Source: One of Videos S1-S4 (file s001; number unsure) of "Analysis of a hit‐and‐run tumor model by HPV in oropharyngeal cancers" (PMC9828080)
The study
The authors use UDSCC2 (SCC2), a human HPV type 16-positive oropharyngeal cancer cell line that constantly expresses Cas9. A guide RNA switched on by doxycycline directs Cas9 to a viral oncogene. They test what removing that gene does to the cells in culture and to tumours in mice.

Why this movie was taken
It is part of the cell culture tests of the system. The videos cover cells with a guide against HPV16 E7, a guide against HPV16 E6, or an off-target guide (against HPV18 E7), and probably cells without a guide. The file does not say which condition this is; doxycycline in culture was 10 µg/ml. Single panel, label-free holographic phase imaging (Holometer) at 37°C and 5% CO2, with no fluorescent marker; grey level comes from the phase image. Scale bar 100 µm, marked every 25 µm. Frame interval and total duration are not given.

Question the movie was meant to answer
How do the number, shape and behaviour of the cells change, if at all, over the recording?

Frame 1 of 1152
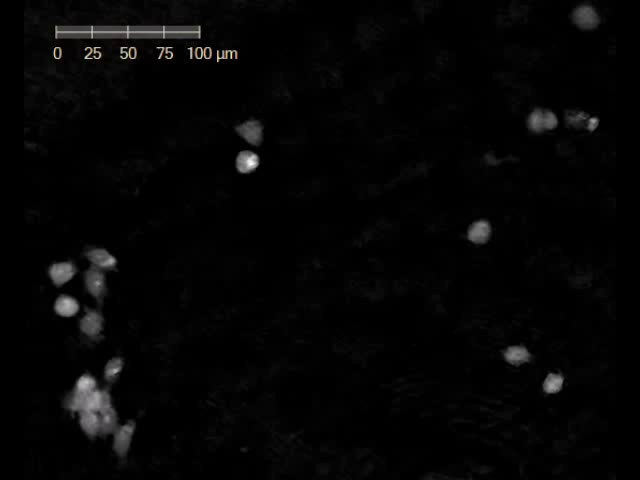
These are UDSCC2 cells, an oropharyngeal carcinoma line whose growth is driven by HPV16 E6 and E7. From other work, E6 sends p53 for degradation and E7 inactivates RB, so the cells keep entering S phase and tolerate damage that would normally stop or kill them. Cas9 is always present here, and doxycycline supplies the guide. Cutting E7 should let RB restrain the cycle, and cutting E6 should let p53 recover, leading to arrest, senescence or apoptosis. An HPV18 E7 guide should find no viral target, so those cells should keep dividing. The file does not say which condition this is.

At the start the population is sparse, with roughly twenty cells, some single or paired and the rest in a loose group and a tight clump, as expected of epithelial cells that adhere to one another. Most are compact, about 15–20 µm across, and their strong phase signal means they are optically thick, so they are poorly spread. A few are angular or drawn out, suggesting attachment has begun. Recent seeding probably explains this better than mass death, though rounding for mitosis or early stress cannot be excluded for single cells. One granular, fragmented body beside a two-lobed cell or touching pair is probably a dying cell or its remains.

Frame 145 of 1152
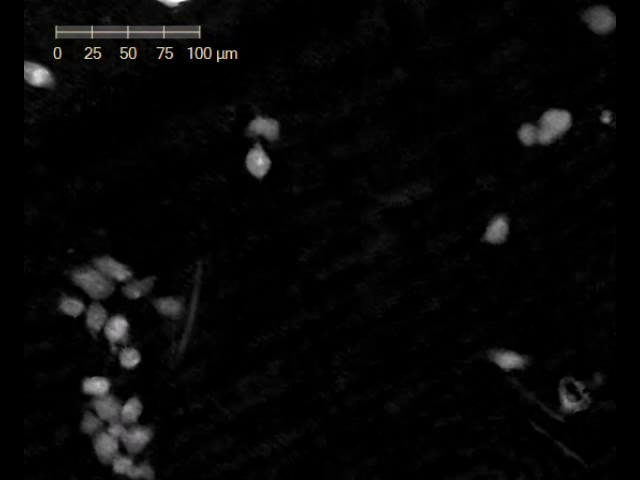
The UDSCC2 cells are alive, motile and dividing. In the loose group, one round cell became dumbbell-shaped and gave two bodies that moved apart. Another, tapered cell was later replaced by two cells joined by a thin link, which could be a late cytokinetic bridge. The group went from five cells to seven, as two divisions would predict. The clump has opened into separate cells, so its higher count partly reflects less overlap. Neighbouring cells have lengthened, probably as adhesions and actin pull them flat, which supports the earlier idea of recent seeding.

Near the remains seen earlier, a newly arrived, dense round cell split abruptly into two bodies that sprang apart, drew together again and rounded up, as daughters do after cytokinesis. Both then settled on the two-lobed pair; the large mass there is better read as contact or overlap than fusion. The compact cell beside the spindle-shaped one became ragged and then a hollow ring, probably a dead cell losing its dry mass, although debris strands confuse this.

Early proliferation does not identify the condition: after cutting, existing E6 or E7 must still decay.

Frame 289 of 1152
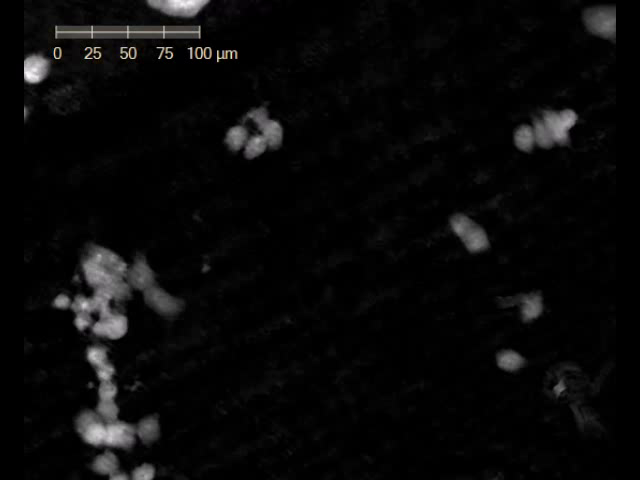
The UDSCC2 cells are cycling, and two isolated cells divide almost in step. The spindle-shaped cell beside the dead ring and the single cell between it and the pair near the old remains both pulled in and became round and strongly phase-shifting, as expected when a cell loosens its adhesions for mitosis. Within about four frames each had given two bodies. Each pair shared its mother's summed phase signal almost equally, so dry mass was handed to daughters rather than lost. The single cell's daughters drew back together and flattened side by side. The spindle-shaped cell's daughters stayed joined as a bent, two-part body and then parted. A faint strand on one of them swings from side to side, so it is more likely loose matrix or debris than a protrusion. In the isolated two-cell cluster, a round cell also split, and the cluster reached about four bodies.

Cells also keep reorganising. Two cells flanking the loose group flattened and lined up end to end, while others formed a column reaching toward the clump. A cell that left the clump may have joined it, so not every added body there is a newborn.

Late in the interval, several small round bodies appeared within the loose group. They could be apoptotic fragments or small, poorly spread cells. The ring faded to a faint halo, supporting a dead cell losing dry mass.

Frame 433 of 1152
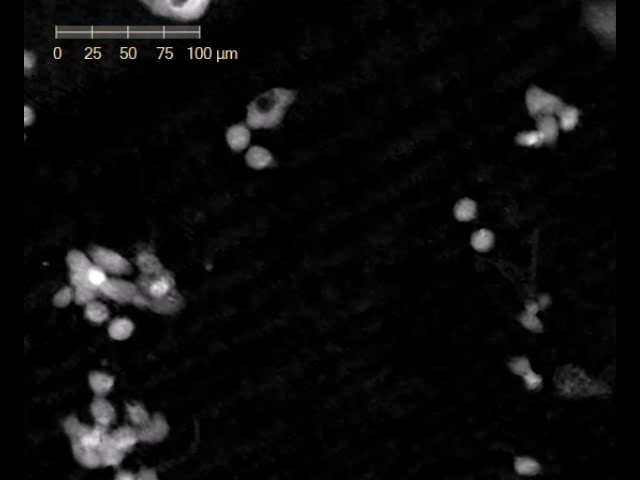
The UDSCC2 population is growing and entering a second round of division. The single cell's two flattened daughters together more than doubled their summed phase signal since birth, so they have built dry mass. They lengthened, narrowed to a thin waist and came apart into two similar, dense round bodies. This is the late release of sisters born earlier, and their rounding at the end suggests that both are entering mitosis.

The spindle-shaped cell's daughters each rounded in turn. One then became two clear lobes, as division would produce. The other has just broken into a branched body of about three small parts; because it rounded first, division with surface blebbing is likelier than fragmentation. The spacing, about 215–250 frames after their own birth, fits one cell cycle.

Both cells flanking the loose group rounded in turn, then flattened again beside it. Each may have entered mitosis, but overlap hides any daughters, and loosened adhesion would look similar. One small body noted earlier stayed round and intact, which favours a living cell over an apoptotic fragment. The column partly drew back into the clump.

In the isolated cluster, one cell merged with a hollow-centred neighbour, through contact, engulfment or fusion. Growth and possible stress therefore coexist, without showing which guide is present.

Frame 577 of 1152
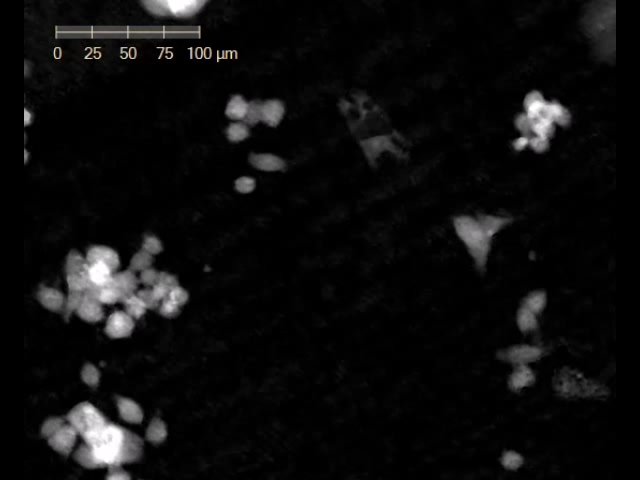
The UDSCC2 cells complete a second round of division, while at least one cell is ailing. The single cell's two rounded daughters divided almost together, giving a row of about four lobes that then spread into one three-pointed mass. Re-adhesion of four related cells explains this better than fusion or failed cytokinesis. The spindle-shaped cell's descendants now look like about four cells, one flattened into a new spindle, so they divided again rather than fragmented. Above the loose group, a rounded cell forked and gave two bodies, another likely division.

In the isolated cluster, the hollow-centred cell let go of its neighbours, crawled off within about ten frames and stretched out nearby. Two compact round cells it left behind divided soon afterwards, one passing through a thin, ragged shape before two round daughters formed, so raggedness alone does not mean death. The crawling cell's voids enlarged until only a dim, torn-looking lattice remained, suggesting swollen, fluid-filled vacuoles and serious stress.

Late in the interval, a flattened flanking cell of the loose group gave way to small round bodies, possibly daughters, exposed neighbours or apoptotic blebs. The guide remains undetermined.

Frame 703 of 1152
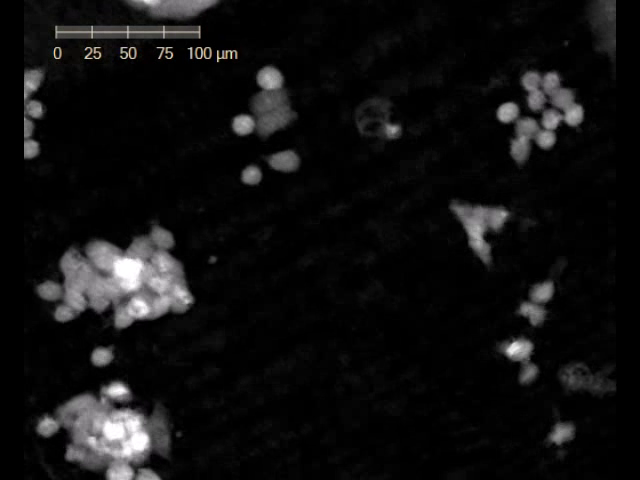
The UDSCC2 cells regroup into tighter colonies while the lone lineages enter a third round of division. The three-pointed mass became lobed; a small round cell left its tip and split in two, and the mass briefly showed four or five lobes before spreading again. It is therefore several adhering cells, not one fused cell. Among the spindle-shaped cell's descendants, one rounded cell split in two, and a dense round one soon afterwards gave way to smaller bodies. This comes about 260–270 frames after their parents divided, so the cycle has not stalled in these cells.

In the larger colony, neighbours press together until their borders blur, consistent with stronger cell–cell adhesion, although overlap hides how many cells it holds. Its outlying cell rounded and was soon replaced by two bodies, and a large, dense round cell on the opposite free edge gave way to smaller ones; both fit mitosis, though cells shifting out of the colony could contribute.

The tight cluster farthest from this colony opened into about ten separate round bodies. Its area rose by about three quarters but its summed phase signal by only about a quarter, so much of the apparent gain is loss of overlap.

The vacuolated cell's torn-looking parts drew together into a round, multi-void body, so it could still contract. It then faded to a thin ring beside a dense remnant or neighbour, making death likely. The guide remains undetermined.

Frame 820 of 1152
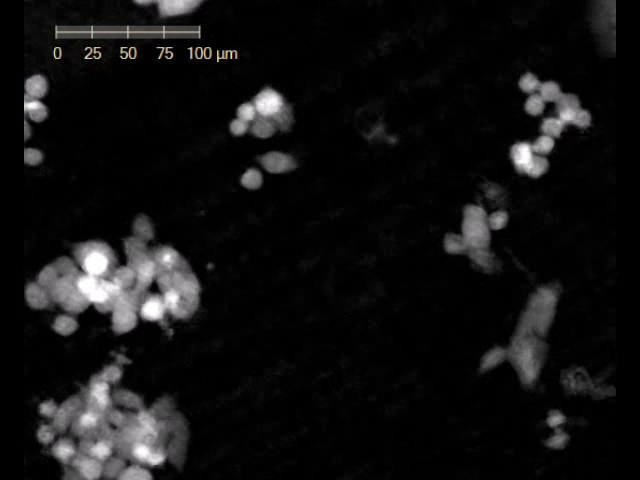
The UDSCC2 cells keep dividing and then regain a spread, adherent form. The uppermost cell of the spindle-shaped cell's family rounded and split in two; its daughters joined the bodies below, and at least six small cells flattened into one smooth, elongated group about 75 µm long. In the small central cluster, a dense round cell stretched suddenly into ragged pieces and within about four frames was two round daughters. A separate small cell below the elongated group did the same, which favours division over fragmentation. In the distant cluster, a dense round cell on the flank also split, so its changes are not only rearrangement.

In the larger colony, a dense mass resolved into two round, strongly phase-shifting bodies that moved apart, as mitosis would produce, although cells stacked on the colony could look the same. Dense round cells persist there, and a gap opened among their neighbours, so its contacts are still remodelling. The single cell between the colonies moved into the lower one, a gain by joining.

The three-pointed mass now shows a broad, two-part body with attached round cells; one of these hollowed and dimmed late on, probably dying. The vacuolated cell faded to a faint remnant, strengthening the case for death. Proliferation and loss coexist, and neither reveals the guide.

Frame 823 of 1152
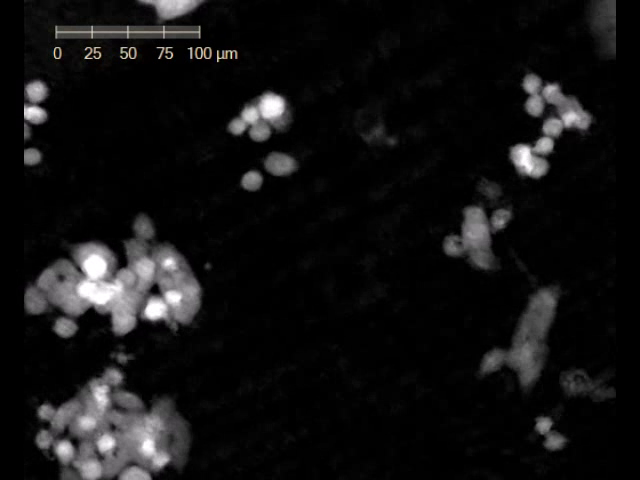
The UDSCC2 population stays essentially the same over these three frames: no division completes, no cell clearly dies, and both colonies hold together. The visible changes are quick adjustments of shape and contact. Below the small central cluster, a cell tapered at both ends drew in its points and became a smooth oval, so it probably released end adhesions. That could precede mitosis, but it could equally be a pause in crawling.

In the larger colony, a faint dark spot among the flattened cells became a distinct small hole, either a vacuole or a gap between neighbours. The dense bodies beside it now blend together, probably by packing or overlap. The two small round cells attached to the broad body look darker inside, which might be early vacuolation like that of the third one, already a dim halo, though a slight focus change could do the same. The elongated group's internal borders have blurred, as tight contact between its cells would produce.

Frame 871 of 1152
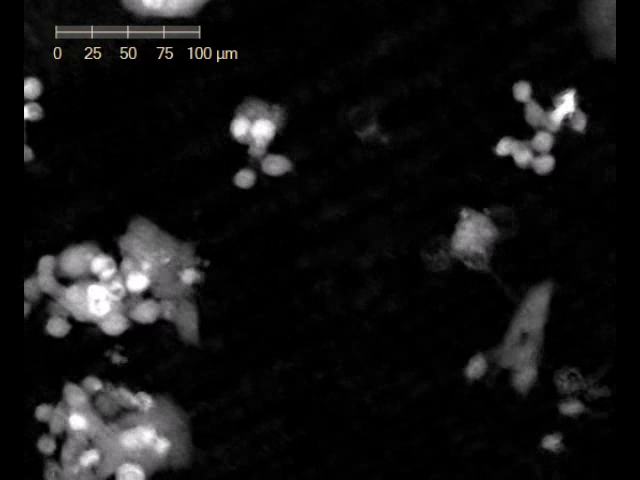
Adhesion and death now run side by side in the UDSCC2 population. In the larger colony, cells on one flank flatten early into a broad, thin sheet with pointed edges, probably by actin-driven spreading, and the lower colony also keeps a wide sheet. Dense round cells still sit among them. One gave way to smaller bodies late on, as division could produce, but several now look ring-like, so vacuolation or fragmentation is at least as likely, unless thick cells are distorting the phase image. Small pieces beside a dense cell at the margin could be blebs.

The two round cells attached to the broad body hollowed and faded to dim halos, which favours real vacuolation and probable death over a focus change. The broad body itself developed voids, then contracted into a ragged, compact mass, probably stressed.

The oval cell repeatedly re-formed a point without dividing, so my mitosis suggestion weakens. The distant cluster's added bodies probably reflect unstacking. The guide remains undetermined.

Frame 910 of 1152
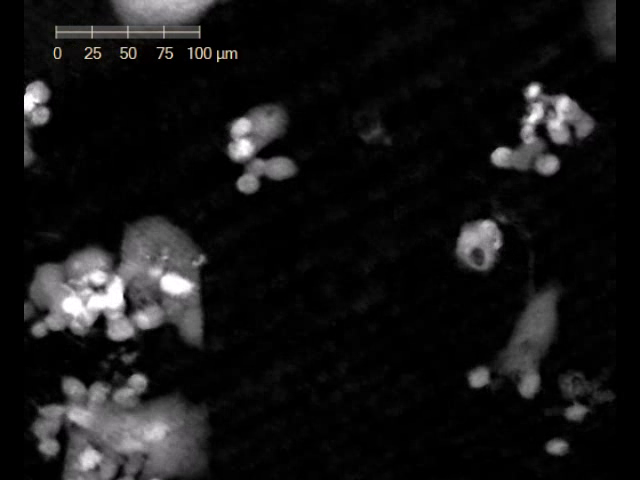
The UDSCC2 population keeps remodelling, with one probable division. In the distant cluster, a round cell stretched into a ragged column and was soon replaced by several small round bodies, as dividing cells here have done before, though overlap makes this less certain. The broad, ragged body beside the elongated group rounds up to about 30 µm and gains a single large dark void, roughly 10 µm across, which persists. This may be a fluid-filled vacuole or a space enclosed between cells: the body descends from several adhering cells and carries the phase signal of at least four, so it is better called a mass than one cell. That signal does not fall as the void forms, unlike in its faded neighbours, so the mass is stressed at most. A thin strand near it swings freely and is probably debris.

In the larger colony, two dense cells on the thin sheet converge into one elongated, very dense mass. That is the reverse of division and more likely stacking or tight contact than fusion. A round cell at the colony's lower edge turns granular, then gives way to smaller bodies, by blebbing or division. Debris between the colonies increases, making some death more likely.

The lower colony's sheet spreads by about 10 µm and a distant-cluster cell flattens, so adhesion remains functional. The guide remains undetermined.

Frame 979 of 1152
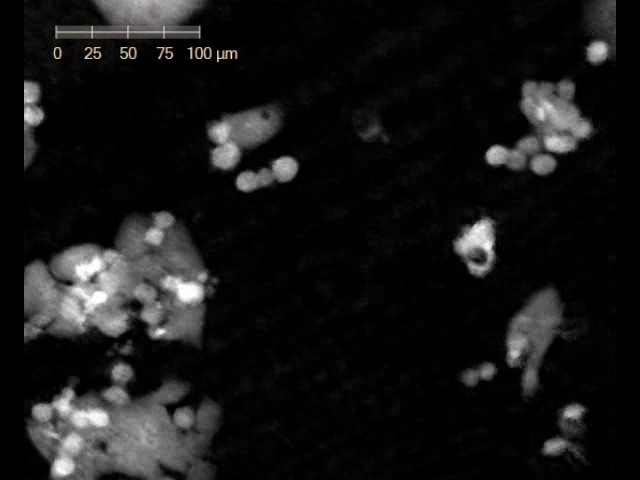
The UDSCC2 cells divide around the elongated group while parts of the culture look stressed. A round cell touching the group's lower end stretched into ragged pieces that flattened against it, and the round cell beside it broke up the same way and reappeared as two small round bodies. Both resemble divisions seen earlier more than death. Dark spots appear transiently in the group, and late on it becomes forked with a dense body inside.

The large-void mass briefly opens into about four rounded bodies around dark gaps, so several cells enclose the void; they then pack into a ragged, dense body with loose material around it. The broad cell of the small central cluster carries a persistent void of about 5 µm. Beneath the larger colony's sheet, a smooth round cell abruptly gives two or three bodies, one granular; division with blebbing and apoptosis both fit.

The distant cluster flattens from separate balls into a continuous, thinner mass with round cells on it, probably by spreading and adhesion. The dense mass on the larger sheet repeatedly separates into two bodies and rejoins, supporting contact rather than fusion. The oval cell has rounded, reopening mitosis as a possibility.

Single round cells appear or vanish between successive views, probably loosely attached and drifting, so counts are unreliable. Late on, the lower sheet's edge becomes lobed, perhaps as its cells retract. The guide remains undetermined.

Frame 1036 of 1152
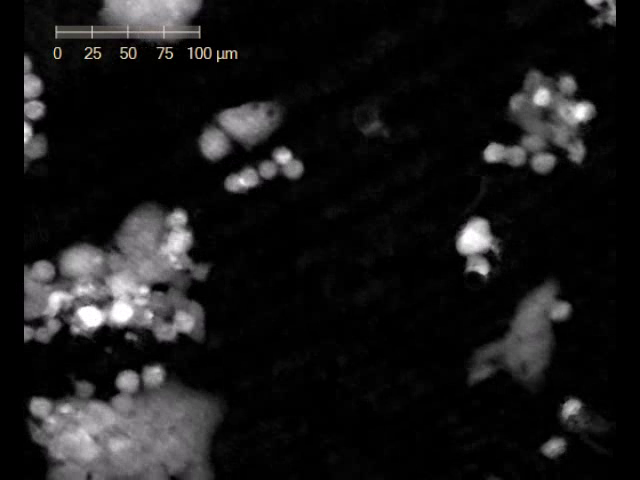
The UDSCC2 cells divide repeatedly here, and the two large colonies diverge. Below the small central cluster, the rounded oval cell became dense and two-lobed, stretched for two or three frames into a ragged, beaded string, and then gave two similar round daughters. This is an unmistakable mitosis, and it shows how fragmented a dividing cell can look. In the elongated group, round cells bulged from the flank and sank back, one after a ragged stage that also fits division. Below it, the group absorbed the neighbouring pair and spread into a pointed sheet.

In the lower colony, the gaps closed early and the sheet became broad and continuous, so the retraction I suggested did not continue. In the larger colony, the thin sheet opened between its two halves. A dense body at its margin stretched and turned ragged, then became two round bodies, so division or separation of stacked cells is likelier than death. A round cell at the lower half's corner notched and split in two, and the half gave way to small bodies as cells rounded. Two very dense round cells inside could be mitotic or dying.

The large-void mass first widened its void, then abruptly pinched into a compact dense body and a cup holding the void, through fragmentation or partial opening. The guide remains undetermined.

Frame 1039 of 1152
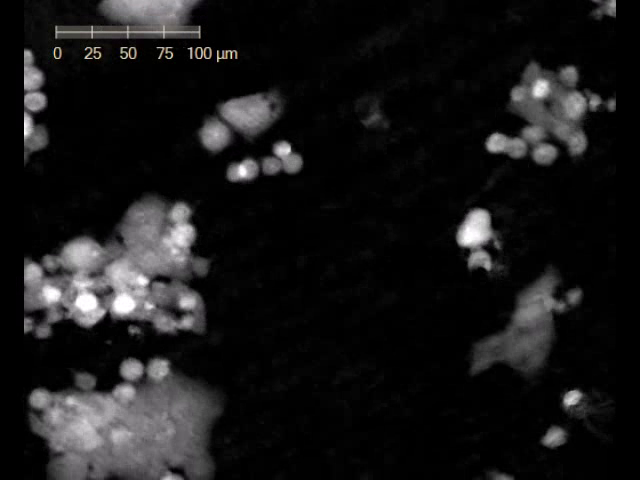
The UDSCC2 cells mostly hold their positions over these three frames, while the large-void mass opens further and several small bodies appear. In the large-void mass, the cup loses the far rim of its void and is left as a crescent beneath the dense body. The thin wall around the void has probably ruptured or drawn back; fragmentation and reversible opening both fit.

The round cell attached to the elongated group's sheet is replaced by two smaller, unequal bodies. Earlier divisions here passed through similar uneven shapes, so division is at least as likely as blebbing, and an uncovered neighbour is possible. Small bodies also appear beside the distant cluster, either shed fragments or loose cells drifting in.

In the larger colony, a hooked cell draws into a compact dense body, probably by releasing adhesions, and the gap in the sheet's lower half widens. The two very dense cells show no cleavage. The lower colony's sheet and the new daughters below the small central cluster remain intact, so loss is local. The guide remains undetermined.

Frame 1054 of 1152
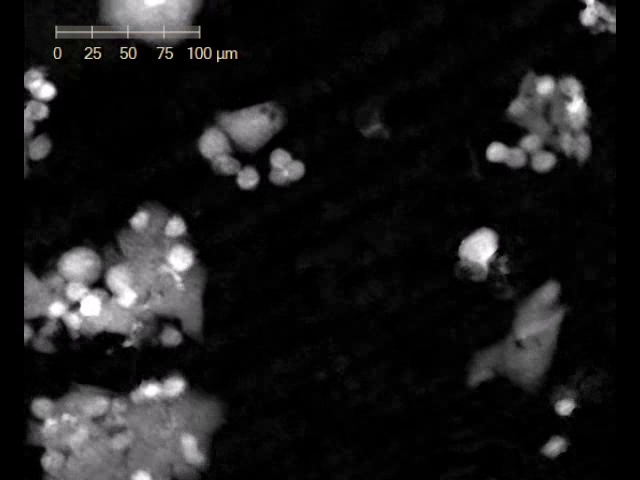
The UDSCC2 cells mainly re-adhere and close gaps in their sheets, while the opened end of the large-void mass collapses. In the larger colony, the sheet's lower half quickly resealed into a continuous, pointed flap, leaving only small holes. Its opening was therefore reversible, probably through renewed spreading and cell–cell contact. The two very dense cells came together, then one gave way to a broader, thinner body beside the other; respreading fits this better than death, with no cleavage seen.

The two unequal bodies beside the elongated group were absorbed into its sheet, as living daughters re-adhering would be. That sheet gained two small dark spots, either vacuoles or gaps between cells. The small bodies by the distant cluster also appear to have joined it.

The large-void mass's cup collapsed into ragged, faint material, but its dense body persists, and late on a pale rounded part bulges from its underside. The daughters' row rearranged without clear gain or loss. On the lower colony, round cells gathered along the margin and internal borders reappeared. The guide remains undetermined.

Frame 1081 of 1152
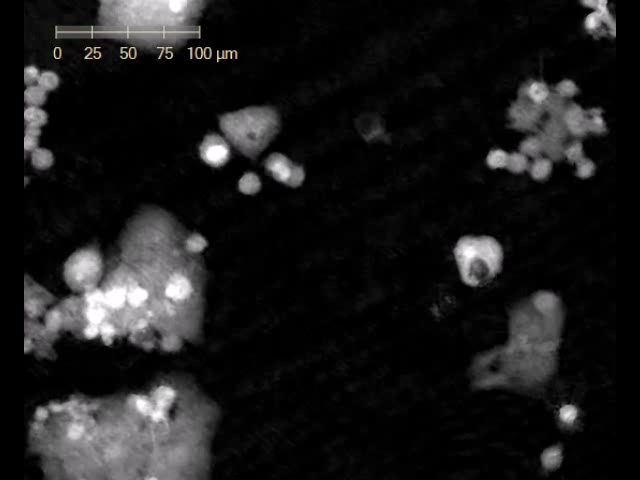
The UDSCC2 cells mostly consolidate, and the large-void mass proves resilient. Its dense body closed around the void again early and kept a thick, continuous rim while the loose debris detached, and a small denser lump appeared inside the void. The mass can still contract and reseal, so it is living.

In the larger colony, the dense round cells gradually drew together into a packed, branching row on the sheet, whose upper lobe became smooth as round cells left its surface. This fits sorting by cell–cell contact, with poorly attached or dying cells sitting on adherent ones; no cleavage is resolved. Granular, ring-like bodies appeared late at its lower edge, and small bodies lined the lower colony's margin, possibly blebs.

Beside the small central cluster, two attached cells became one dense body and the three-lobed group became two, more likely stacking than fusion. At the very end, one cell at the elongated group's pointed tip pulled out of the sheet into a dense ball, as a cell entering mitosis would, though simple loss of adhesion is possible. A void or gap opened at the group's other end. The guide remains undetermined.

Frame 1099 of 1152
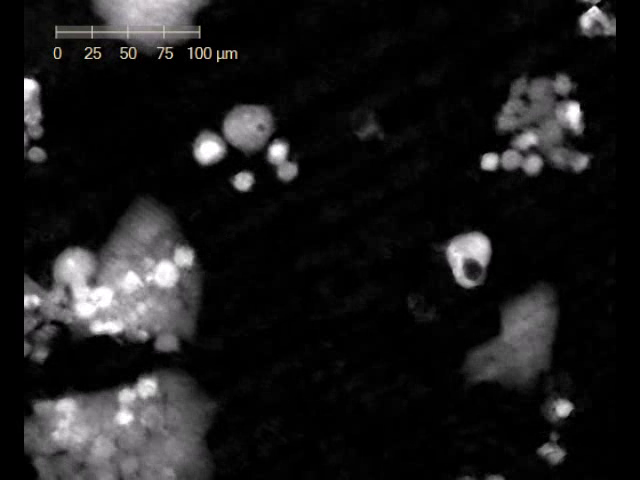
The UDSCC2 cells go on dividing within and beside their adherent sheets. The elongated group's round cell darkened across its middle, was drawn within two frames into two ends, and both parts flattened back into the sheet: a cell that left the sheet to divide and then rejoined it. The dark spot at the sheet's other end closed, which fits a gap resealed by spreading slightly better than a lasting vacuole. Below the sheet, one of two single round cells abruptly became angular and knobbly and separated into two parts, which also fits division. The other has faint material around it, possibly blebs or attached debris.

In the small central cluster, the dense double body reopened into two, confirming stacking rather than fusion. The broad cell drew in its corners and rounded, still carrying its void, so loosened adhesion or stress is likelier than mitosis. The large-void mass keeps a thick, closed rim.

In the larger colony, the packed row thinned and broke up. On the lower colony, one dense cell lengthened and became two bodies. Division is possible, but this group had about three lobes at the start, so uncovering is equally plausible. The guide remains undetermined.

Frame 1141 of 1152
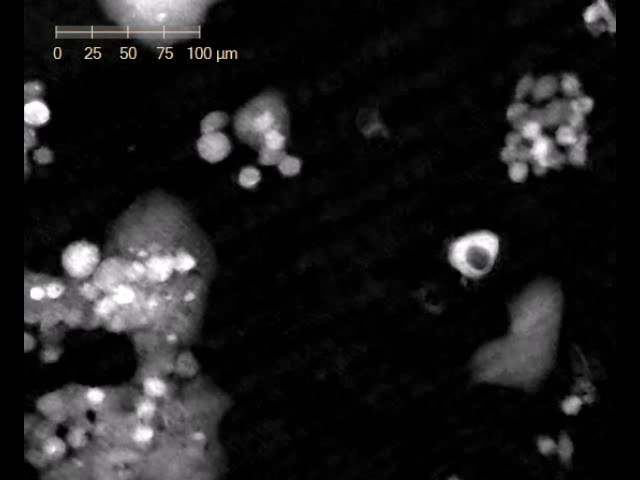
The two UDSCC2 colonies join here. A small cell at the larger colony's lower edge first reached across the gap. The lower sheet then extended up to meet it, and the contact widened into a continuous neck roughly 25–30 µm across. This is probably lamellipodial spreading followed by cell–cell adhesion, so the sheets still migrate actively. Late on, two small holes opened in the lower colony, either gaps pulled open or vacuoles.

Division continues meanwhile. In the elongated group, another cell contracted into a dense ball, stretched within two frames into a beaded row and flattened back into the sheet. Below it, the knobbly cell resolved into two similar round daughters, while its neighbour shrank beside stringy debris and may be dying.

On the larger colony's flank, a big cell drew away, rounding and becoming denser; mitotic entry or loosened adhesion would fit, with no cleavage yet. In the small central cluster, the broad cell lost its visible void and regained a pointed, spread form, so its rounding was reversible. The dense body beside it again separated into two, as unstacking would produce.

The large-void mass remains closed and dense. The distant cluster compacted as outlying cells joined. The guide remains undetermined.

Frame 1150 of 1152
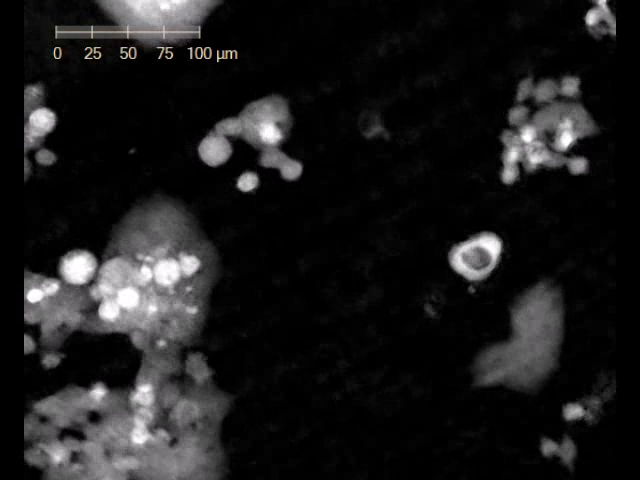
The distant cluster spreads further, as the other colonies did. Within it, a broad, thin sheet with a pointed free edge, about 40 µm across, replaces several round bodies on one flank, emerging mainly late in the interval. Flattening and joining of neighbours is the likeliest cause, through actin-driven adhesion, though overlap hides the contributing cells and fusion cannot be excluded.

In the small central cluster, one round cell stretches into a bridge to the broad cell while the two-lobed body beneath loosens its contact, so contacts form and break together.

On the larger colony, dense cells separate into distinct round bodies, most likely unpacking. Its big rounded flank cell shows no cleavage, so mitosis remains unproven. The neck holds, but a cell beside it turns knobbly and the lower colony shows more small gaps or vacuoles. The large-void mass keeps a closed rim around a grey, rounded content, which could be fluid or an enclosed cell.

No division completes in these few frames. Spreading and local deterioration coexist to the end, leaving the guide undetermined.

